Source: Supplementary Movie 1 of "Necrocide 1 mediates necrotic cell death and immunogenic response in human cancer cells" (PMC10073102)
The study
The authors characterise NC1, a small molecule derived from an earlier series of anti-tumour compounds, and test how it acts on human cancer cell lines in culture and on tumour xenografts in mice.

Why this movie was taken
It is live imaging of human breast carcinoma MCF-7 cells treated with NC1 (100 nM) and stained at the same time with Sytox Green (1 µM). It is a single panel with bright field in grey and Sytox Green in green, overlaid. Sytox Green is kept out of cells with an intact plasma membrane and enters cells whose membrane has become permeable. No untreated control is shown in this file. The legend says images were taken every 10 min and gives the treatment as 8 h; the file has 100 frames, which does not match 8 h at that interval, so the exact time span is unsure. No clock or scale bar is visible in the first and last frames, and the scale is not stated.

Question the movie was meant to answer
How do the appearance of the cells and their Sytox Green signal behave over time in the presence of NC1?

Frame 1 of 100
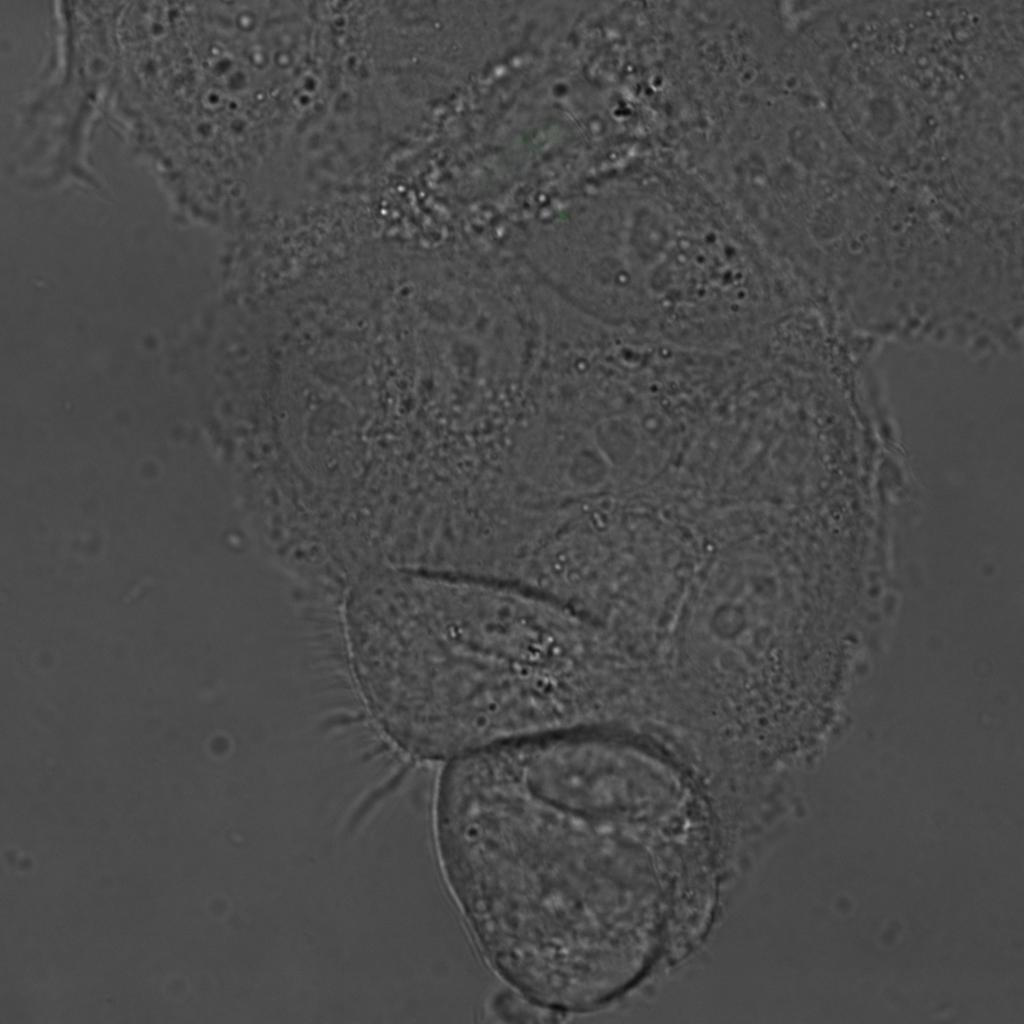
These MCF-7 cells, a breast carcinoma line that keeps its epithelial character, grow as a cohesive island, held to each other by cadherin junctions and to the substrate by integrin adhesions. Each cell's life depends on its plasma membrane: ion pumps work against constant leaks to hold volume and ionic gradients, and a breach lets water and ions in. Sytox Green tests that barrier, because it cannot cross an intact membrane but fluoresces strongly once it reaches nucleic acids, mainly nuclear DNA. The experiment asks whether and when NC1 makes cells lose that barrier, and what shape changes come before or after. MCF-7 cells are known to lack functional caspase-3 (PMC13471130), so their death need not look like textbook apoptosis.

At the start, most of the cells are intact: they lie flat and closely joined, with smooth nuclei, visible nucleoli and no detectable Sytox inside. Fine fibres at the free edge of one cell are filopodia or retraction fibres; a still frame cannot say which. The thick, rounded body at the island's tip, called the tip cell here although it may hold more than one cell, excludes the dye, so it may be weakly attached or already stressed. One granule-rich cell carries a very faint central signal, possibly early dye entry or autofluorescence.

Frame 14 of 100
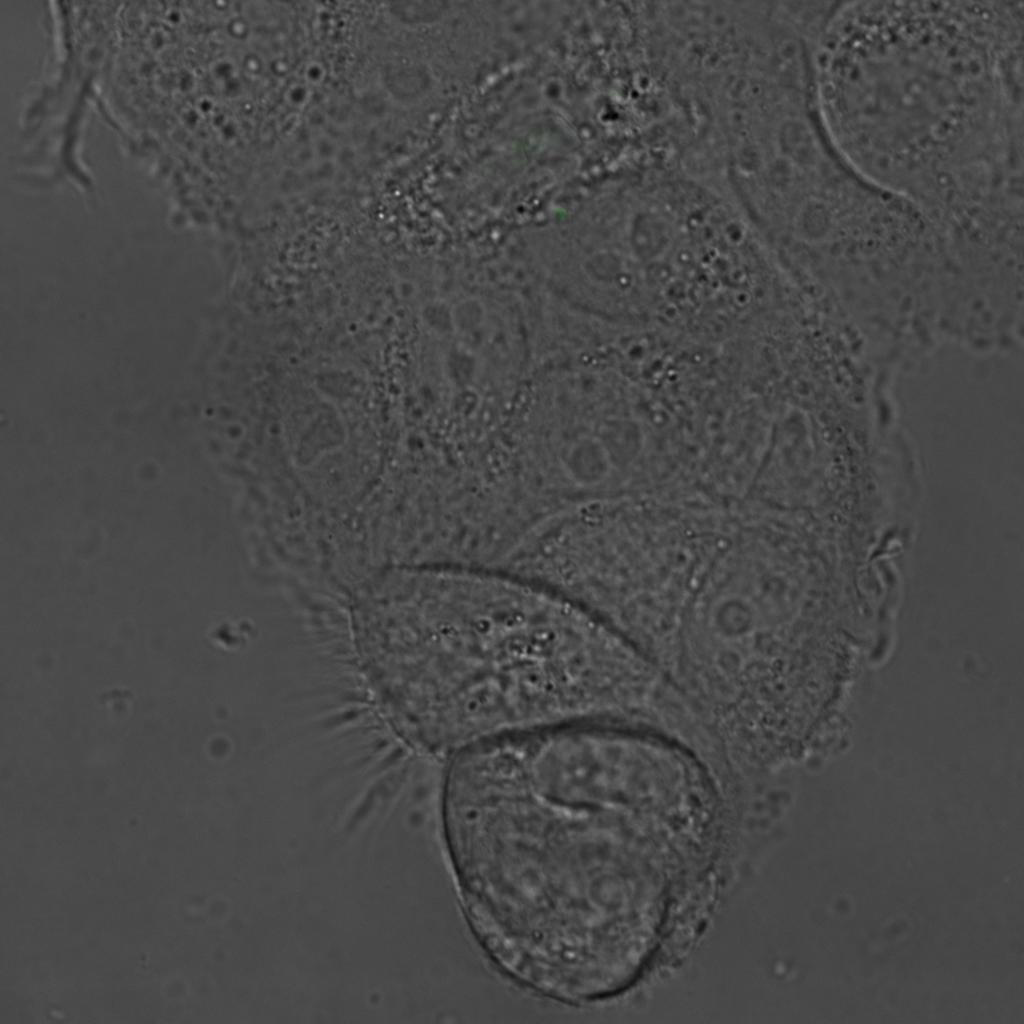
The island keeps its membrane barrier through this interval: no cell gains clear nuclear Sytox, and the faint signal in the granule-rich cell does not build up, so it looks less like progressive dye entry. Membrane folds keep forming and collapsing along one free margin, showing that these cells still have ATP and working actin.

Shape changes come first. Late in the interval, one cell in the upper part of the island draws up from its flat form into a domed body with a sharp, curved edge, its granules lying in a ring and its nuclear outline hard to find. It still excludes Sytox. This could be entry into mitosis, when cells round up and the nuclear envelope breaks down, or early detachment or swelling under NC1; its next shape should help decide. The cell above the tip cell shows more fibres along its slightly receded free edge and a longer raised border toward its neighbours, so it is probably contracting, leaving retraction fibres anchored to the substrate.

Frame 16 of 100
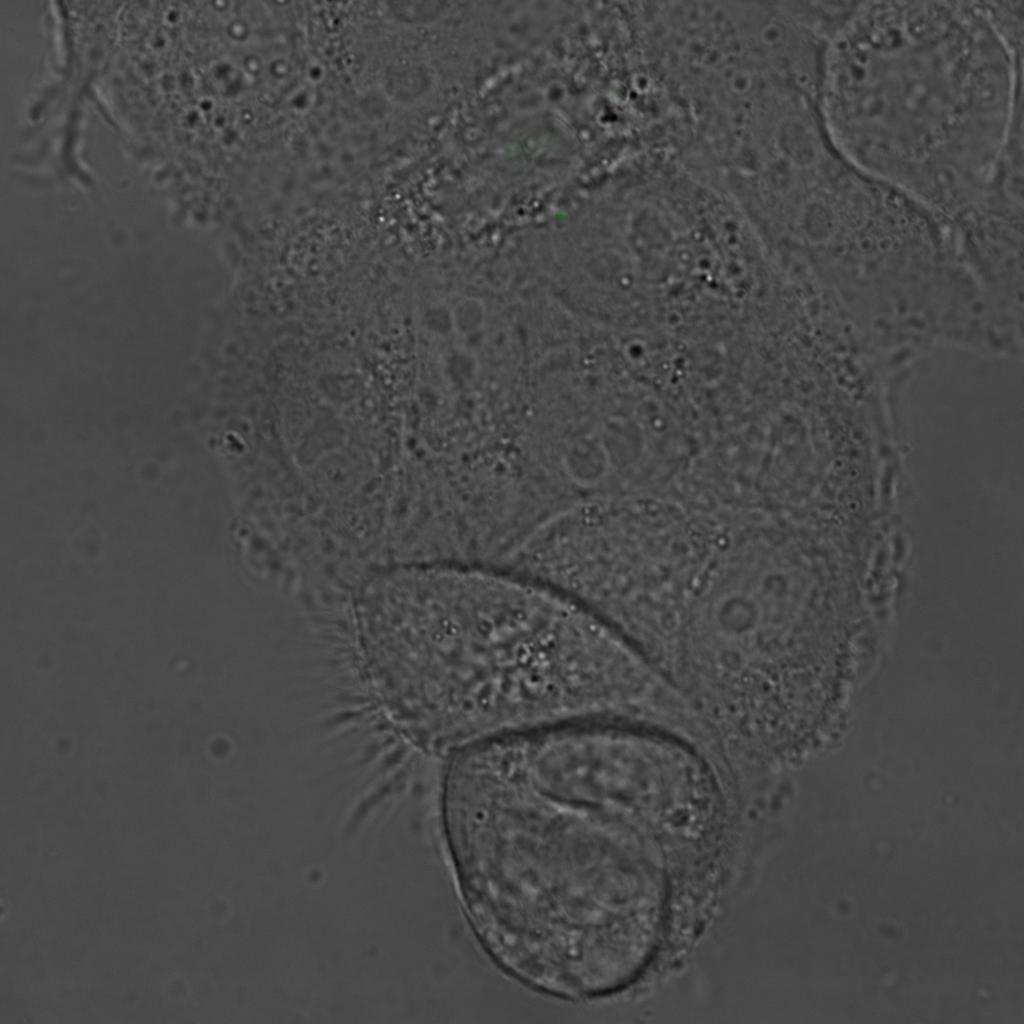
The cells still hold their membrane barrier while their shape goes on changing: none gains nuclear Sytox, and the faint signal in the granule-rich cell stays flat. The clearest change is in the upper cell that had just domed up. Its raised border now shows on both sides, and its granules no longer form such a clear ring. Progressive rounding probably reflects cortical actomyosin tension and loosening adhesion, with internal pressure helping to lift the body. No chromosome plate or cleavage furrow is visible, so mitosis is neither supported nor excluded, and swelling remains possible.

The tip cell's thick body is now set off more sharply from the thin cytoplasm along one side, which fits continued local rounding. The cell above it barely moves: its fibres stay in place along a steady edge, consistent with retraction fibres, so its contraction has paused. Ruffles still come and go along both free margins of the island, so actin remains dynamic there.

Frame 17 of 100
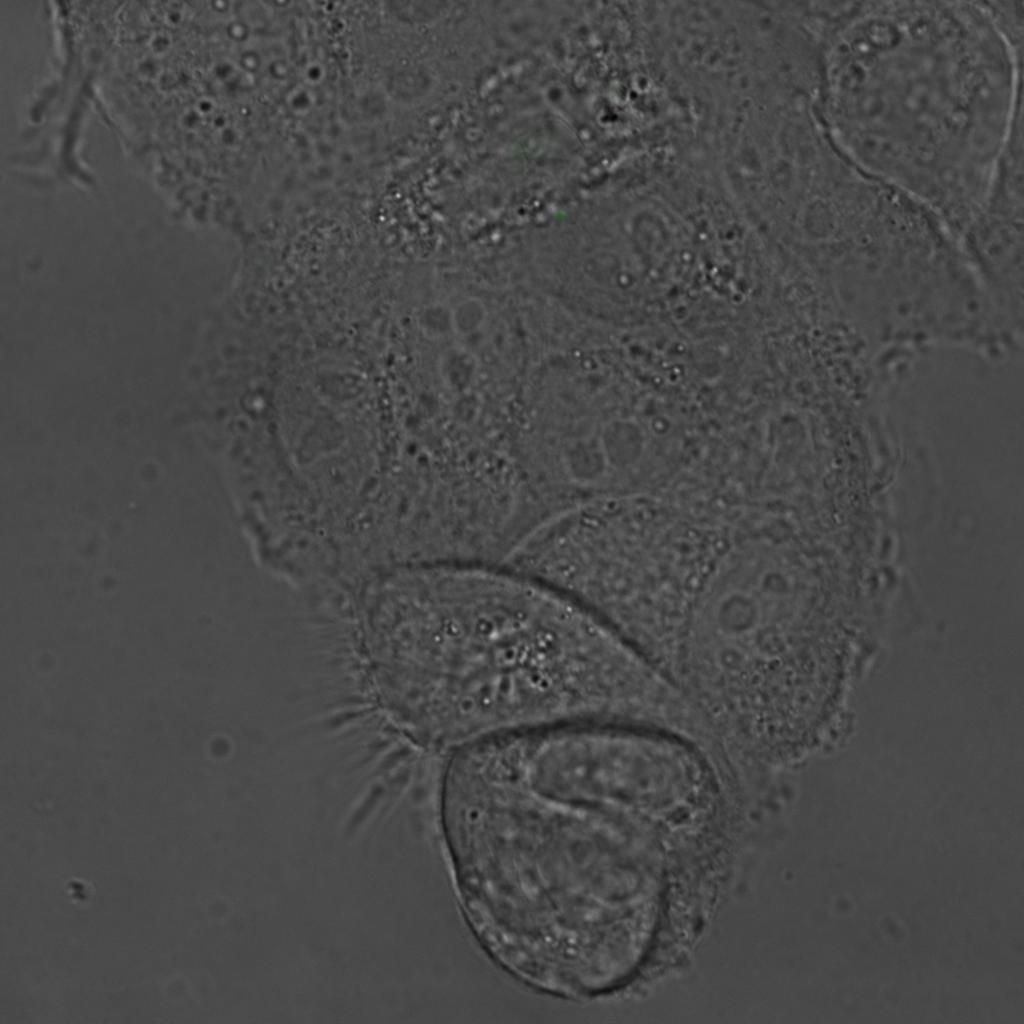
The island stays alive and sealed over this single step: no nucleus takes up detectable Sytox, and the faint signal in the granule-rich cell still does not build. The movement is mostly inside the flat cells, where granules and vesicles have rearranged between frames. This probably reflects motor-driven transport along microtubules, with some vesicles simply moving in or out of focus: one that stood out as a dark body in the middle of the island fades in place rather than travelling. Continued rearrangement suggests working ATP-dependent traffic rather than collapsing cytoplasm.

Along the free margins, folds again change shape without a clear net advance or retreat, so actin turnover continues. The upper domed cell keeps its raised border but shows no chromosome plate, furrow or further clear rounding, leaving mitosis and early NC1 stress unresolved. The tip cell and its fibre-bearing neighbour hold their raised shapes.

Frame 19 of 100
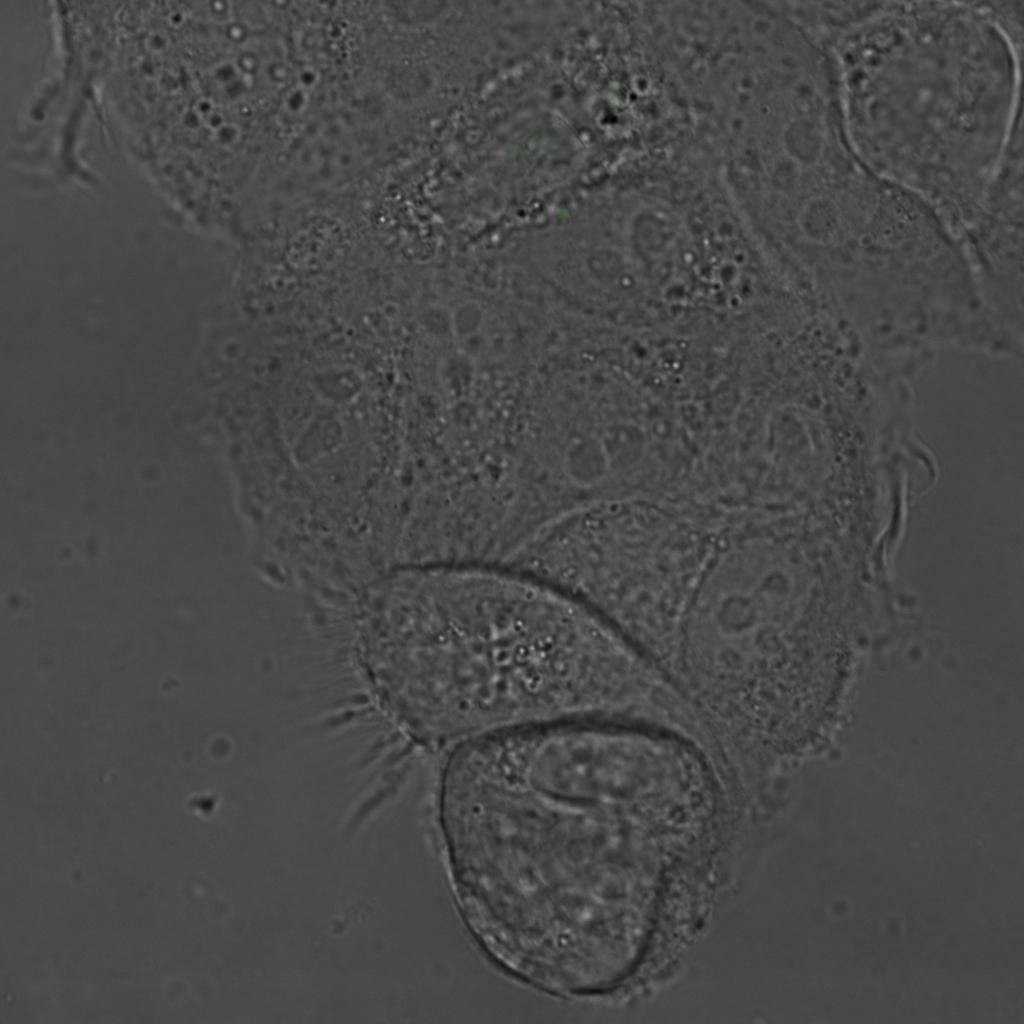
The island remains alive and sealed: no nucleus gains Sytox, and the granule-rich cell's faint signal stays flat. The upper domed cell keeps rounding, as its border on the island side moves inward over both steps and leaves a narrower, more compact body. Drawing in like this fits cortical tension pulling against loosening adhesions better than swelling alone, though cell volume cannot be read from one plane. No chromosome plate or furrow shows, so mitosis and NC1-induced detachment both remain possible.

On the free margin beside the flat cells, a thin sheet of membrane spreads outward and then stands up as tall, curled folds. This is probably a lamellipodium, pushed out by branched actin, that failed to hold the substrate and ruffled backward. Such a cycle needs ATP, so energy supply persists here.

The tip cell stays rounded, but its boundary with the thin flank is partly less distinct, so the sharper separation noted earlier is not a steady trend.

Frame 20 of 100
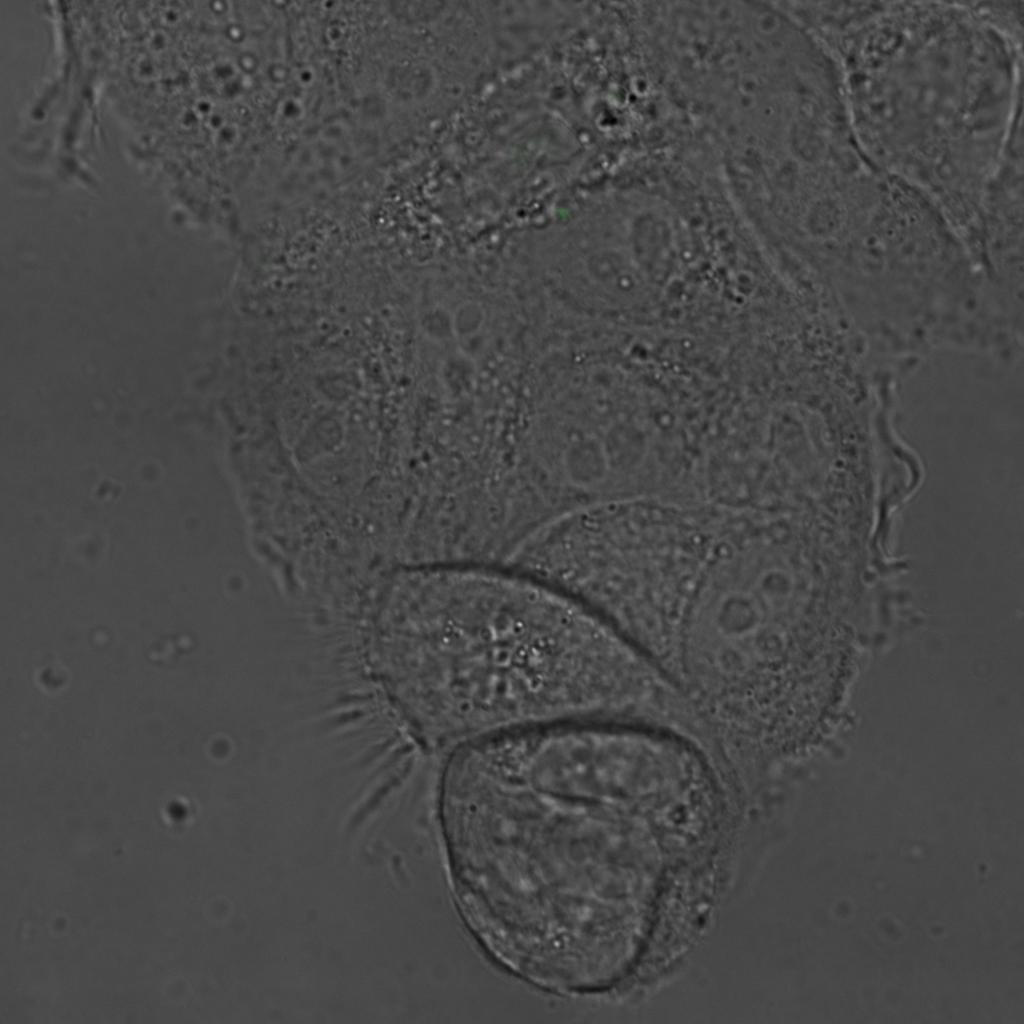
The island stays alive and sealed, and the main activity is at its free margin. Beside the flat cells, the short curled folds of the previous frame have given way to one longer, wavy ridge standing along the edge. This continues the ruffling cycle, probably as branched actin keeps lifting membrane that has not anchored to the substrate. A smaller fold also lengthens on the opposite margin, just above the fibre-bearing cell. Neither margin shows a clear advance or retreat, so the cells are spending energy on actin turnover without gaining ground.

Body shapes hold. The upper domed cell's island-side border stays where it was, so its inward drawing pauses, with still no plate or furrow. The fibre-bearing cell keeps its fibres in place and its granules clustered centrally, which suggests a steady balance between contraction and adhesion. The tip cell stays rounded yet Sytox-free, and the granule-rich cell's faint signal does not build: rounding here has not meant membrane rupture.

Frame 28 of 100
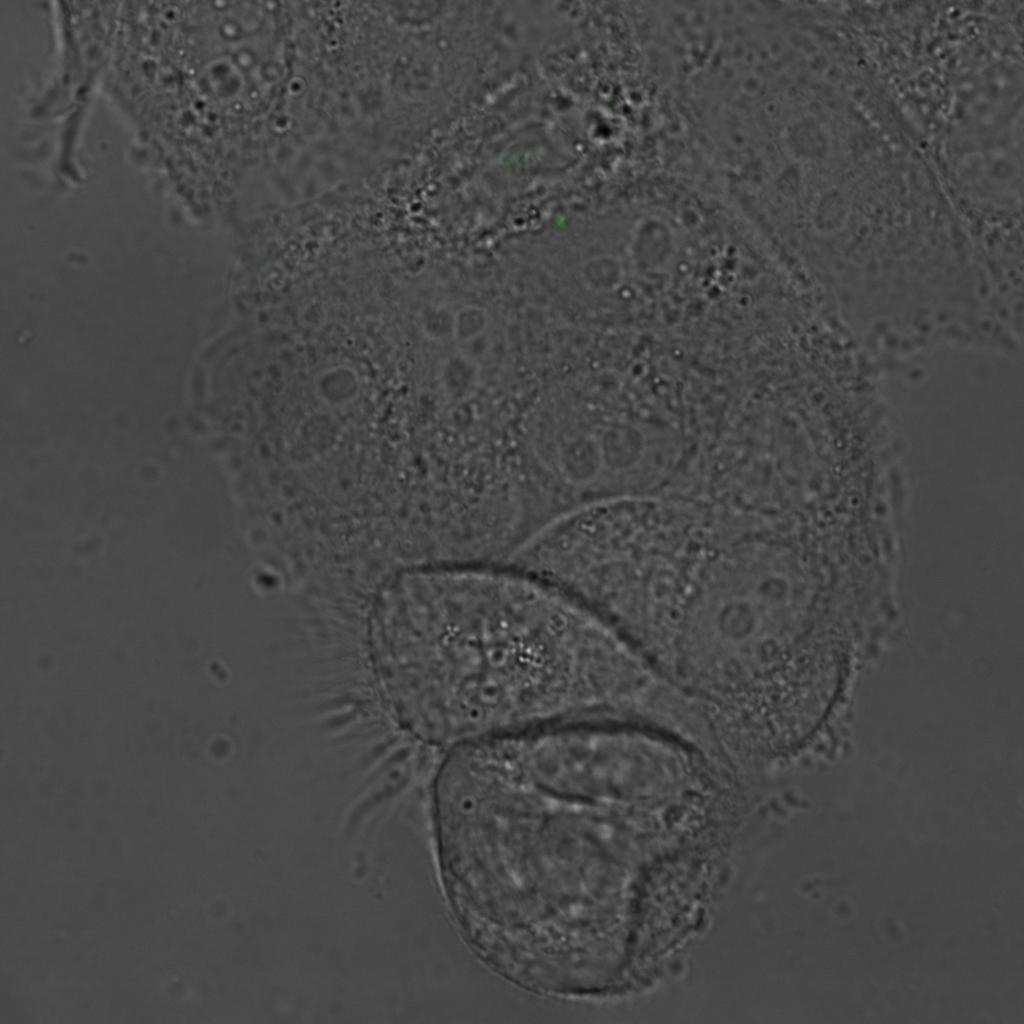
The upper domed cell now shows the first sign that its barrier may be failing. Its raised border breaks up from about frame 21, its vesicles become coarse and crowded, and a faint, compact Sytox patch appears amid them at about frames 23 to 27, peaks at 26 and is gone at 28. A brief leak onto its nucleus would explain this, with the leak then repaired or the nucleus moving out of focus. A smooth, rounded, dye-free area meanwhile grows beside the vesicles, so the cell is probably beginning to swell rather than respreading. No division is seen, which makes mitosis less likely, although part of the cell lies outside the field.

Contraction also affects the lower island, where membranes hold. The fibre-bearing cell draws its free border into a smoother, more continuous contour while the fibres stay in place outside it, which supports retraction fibres. Its neighbour toward the opposite margin develops a dark curved rim inside its ragged fringe, and at the tip a dark boundary curves around the granular flank, which may be a separate small cell. Cortical tension overcoming adhesion would explain all three, but local swelling remains possible.

The tall ridge on the free margin collapses, briefly loops up again, then subsides. The granule-rich cell's signal stays weak.

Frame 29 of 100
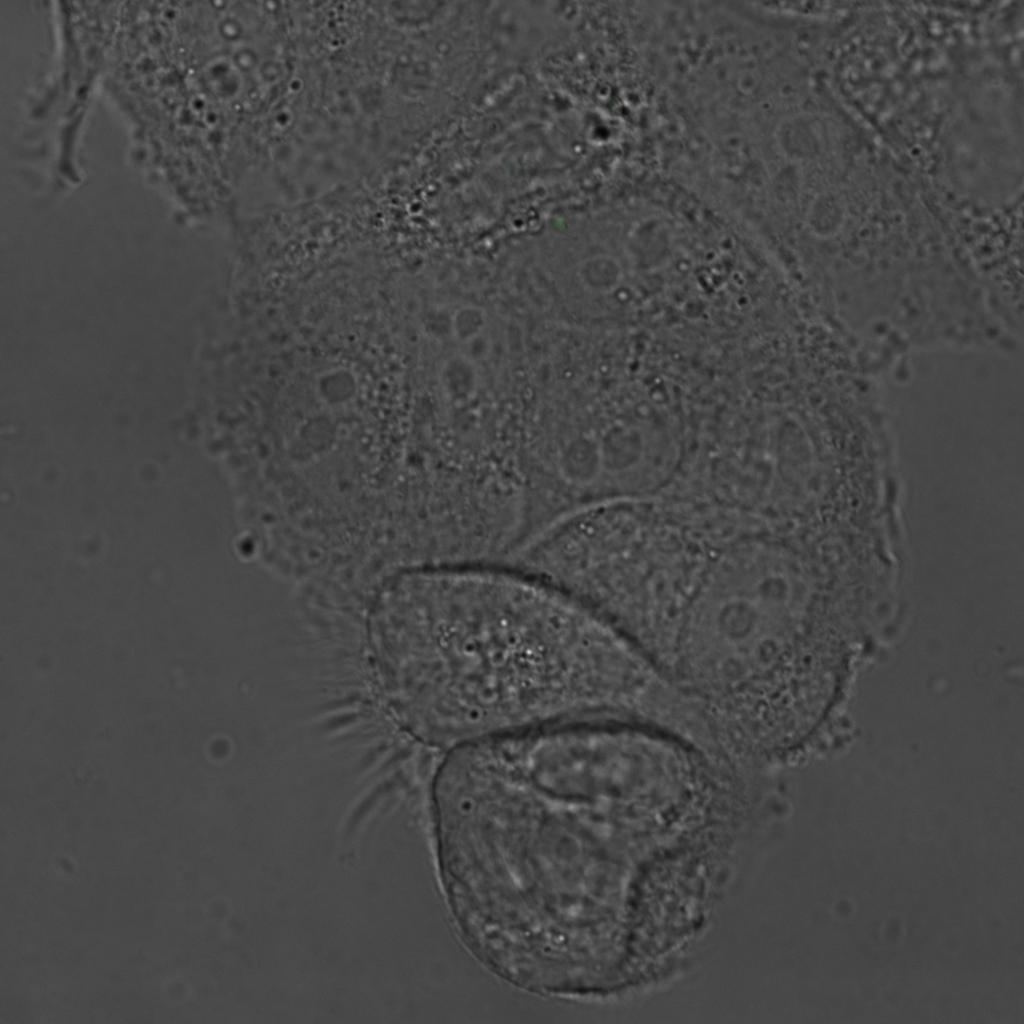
The upper cell that had domed is now swelling: its smooth, clear, dye-free area becomes a well-defined bulge, with coarse vesicles crowded to one side. Water entry lifting membrane away from organelle-rich cytoplasm would give this shape, before any openings large enough for lasting dye entry. A second smooth, rounded edge comes into view beside it at the border of the field, so a neighbour may be swelling too.

The rest of the island stays flat and sealed. Beside the flat cells, a thin sheet stands out beyond the ragged edge with a dark, wavy fold along it, another round of ruffling that is probably driven by branched actin, so the collapse of the tall ridge was not a loss of energy supply. The fibre-bearing cell keeps its smooth contour and fibres while its central vesicles rearrange, and its neighbour keeps its dark rim.

The granule-rich cell's weak central signal is barely detectable and one fleck nearby persists. This argues against Sytox steadily accumulating on its DNA.

